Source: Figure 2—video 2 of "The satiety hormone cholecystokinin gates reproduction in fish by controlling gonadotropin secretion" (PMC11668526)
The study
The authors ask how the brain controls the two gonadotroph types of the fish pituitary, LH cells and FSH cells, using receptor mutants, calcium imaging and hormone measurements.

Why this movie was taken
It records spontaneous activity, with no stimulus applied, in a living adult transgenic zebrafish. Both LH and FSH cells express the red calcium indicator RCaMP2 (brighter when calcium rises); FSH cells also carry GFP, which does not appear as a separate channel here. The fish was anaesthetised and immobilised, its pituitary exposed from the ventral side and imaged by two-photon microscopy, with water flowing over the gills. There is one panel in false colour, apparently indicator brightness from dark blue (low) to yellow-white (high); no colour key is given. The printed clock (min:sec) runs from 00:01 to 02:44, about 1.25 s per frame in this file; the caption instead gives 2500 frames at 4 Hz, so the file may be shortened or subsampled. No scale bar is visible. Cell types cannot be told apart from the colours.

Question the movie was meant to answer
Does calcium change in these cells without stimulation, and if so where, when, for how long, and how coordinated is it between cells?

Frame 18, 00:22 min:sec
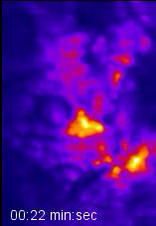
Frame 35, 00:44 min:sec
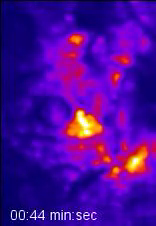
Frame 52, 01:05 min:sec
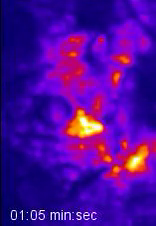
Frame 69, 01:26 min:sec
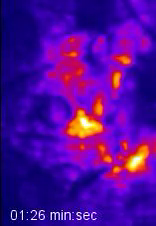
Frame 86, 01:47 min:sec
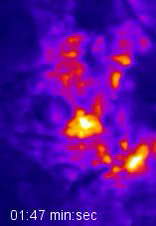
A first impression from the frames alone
A roughly 40 s activity cycle moves toward the central group and may pass to the shoulder. Seen: the elongated cell peaks near 00:11-00:15, 00:51-00:54 and 01:30-01:34. The brightest point lies mid-cell in the first bout, nearer the group in the second, and at the end next to the group in the third. The shoulder then rises near 01:44. When the elongated cell misses its turn near 02:12, the shoulder reaches its strongest level near 02:16. Inference: the 'skipped' beat may be a shift of the active site into a coupled neighbour, or several overlapping cells recruited in turn. Against this, the narrow end of the group rises before the shoulder at 02:06, so the shoulder may have been recruited from there. Gap-junction coupling of LH cells is known in another fish (tilapia), but nothing here proves coupling.

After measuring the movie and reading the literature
Apparent moving beat is probably separate neighbouring cells
What looks like one pituitary cell beating every 40 seconds and passing its beat to a neighbour is probably at least two, and likely three, tightly packed hormone cells firing separately, at sites the authors appear to have marked as separate cells.

What cannot be tested here comes first: this movie shows no cell borders and no cell-type label, has no depth series and no blocker. Whether each source is one cell is therefore inferred.

The movie shows a living zebrafish pituitary in which, by caption, only FSH cells were active. The first reader saw an elongated cell beat about every 40 s, move toward a bright group and perhaps pass its beat to the group's shoulder.

Seen: three of three claimed bouts are real, at 12, 52 and about 92 s. Tissue drift is under half a pixel. Bouts 1 and 2 share a site; bout 3 sits 5.8 px away and looks like bout 2 displaced (r=0.97 after shifting). A weak far-end event at 74 s breaks the march toward the group.

The hand-off fails its tests. Only one of three bouts is followed by the shoulder within 15 s (P=0.68), and 132 near event pairs are no closer in time than shuffled ones (p=0.32 and 0.36). The shoulder also fires before bout 2, and fires most strongly when the strip is silent. Two equal intervals do not establish a clock.

One measurement goes the reader's way: within all three bouts the group-facing end rises 0.7-1.2 s later. This is no longer than one frame, and other sites show gradients of either sign. It allows spread within a source but gives no link to the shoulder.

The best reading is two or more, probably three, overlapping FSH cells (80%). Fig. 2E Fish 1 appears to be this field, and three of three dots on the strip fall within 2.3 px of the far, mid and near sources. That match was made by eye, not blind. Unmixing supports it: bout 1, outside the templates, is mid without near. Evidence against: factorisation needs five components to split mid from near; same-site repeats in this movie correlate only moderately; and in the ex vivo FSH movie four of nine pairs 3.5-7 px apart still match at r of 0.9 or more. One cell with a moving active site therefore keeps 9%.

The paper already describes FSH bursts as sparse and disorganised, and says LH-type gap-junction coupling does not exist in FSH cells. Golan 2016 supports this through FSH release unaffected by uncouplers, though FSH cells do touch. The reader's coupling argument concerns LH cells.

The result is ordinary: the bouts are real, while hand-off, skipped beat and rhythm are unsupported in this one movie. Cause and coupling remain untested.

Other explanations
1. Hand-off to a coupled neighbour, about 5%. For: shoulder follows bout 3 by about 13 s; sub-frame delay toward the group in 3 of 3 bouts. Against: 1 of 3 bouts is followed by the shoulder within 15 s (chance mean 0.89, P=0.68); 132 near event pairs coincide no more than shuffled (within 5 s, 6.8% versus 5.7%, p=0.32; within 15 s, 20.5% versus 19.0%, p=0.36); 1 of 3 shoulder events precedes bout 2 and 1 of 3 comes with the strip silent. With three events a weak link cannot be excluded.

2. One cell with a moving or spreading active site, about 9%. For: within-bout delay; overlap of footprints; Figure 3-video 2 pairs above. Against: bout 3 leaves the mid site nearly dark (mid 8 versus 86 in bout 2), the far end fires alone, three author dots. Delay direction is not a scan-wide artefact: slopes at other sites have both signs and some are as large.

3. A real 40 s clock, about 3%. For: two intervals within 5% (4.4% of random triples; chosen after seeing them). Against: n=2 intervals, different source in bout 3, no fourth bout.

4. Focus or tissue shift, about 3%. In-plane drift excluded; axial shift not testable.

5. Codec or display: not for the bouts; small steps near 31, 62 and 97 s probably yes. Core is near saturation.

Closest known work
PMC11668526 (source, opened): nearest. Same field apparently, three dots on the strip, sparse disorganised FSH bursts. Differs only in not describing the apparent jump of the active site.

PMC4815020 (opened by search terms): LH cells dye-coupled (9 of 11, zebrafish LH:tagRFP) and tilapia LH release sensitive to uncouplers; FSH release unaffected; FSH cells do touch neighbours; cites less coordinated FSH activity in medaka. The passages read show no spontaneous calcium in vivo. No FSH dye-transfer test was seen, so FSH coupling is argued against rather than directly excluded.

PMC11211334: searched inside for three terms, no match. PMC4834476: abstract only, stellate networks, an untested indirect route.

Left as new: only the remark that neighbouring sources can look like one migrating beat in this movie.

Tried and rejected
Kymograph: separate blobs, no front joining bouts. Drift: too small (15). Hand-off and neighbour chance tests: no excess (22); event list is inclusive (59 events, some weak or adjacent to compression steps). Within-bout delay tested because it could overturn the reading: real but sub-frame (40), no common direction elsewhere (41). Footprint correlation as sole evidence for separate cells: rejected, since same-site repeats in this movie also correlate poorly; the ex vivo same-site median is 0.96 (27 pairs) but 0.87 at 3.5-7 px (40). Factorisation with 3 components merges sources (11). Figure 2-video 3 detection before the LH rise: noise-like (27). Brightness comes from a guessed Fire colour table; amplitudes are display units, and time assumes 1.25 s per frame.

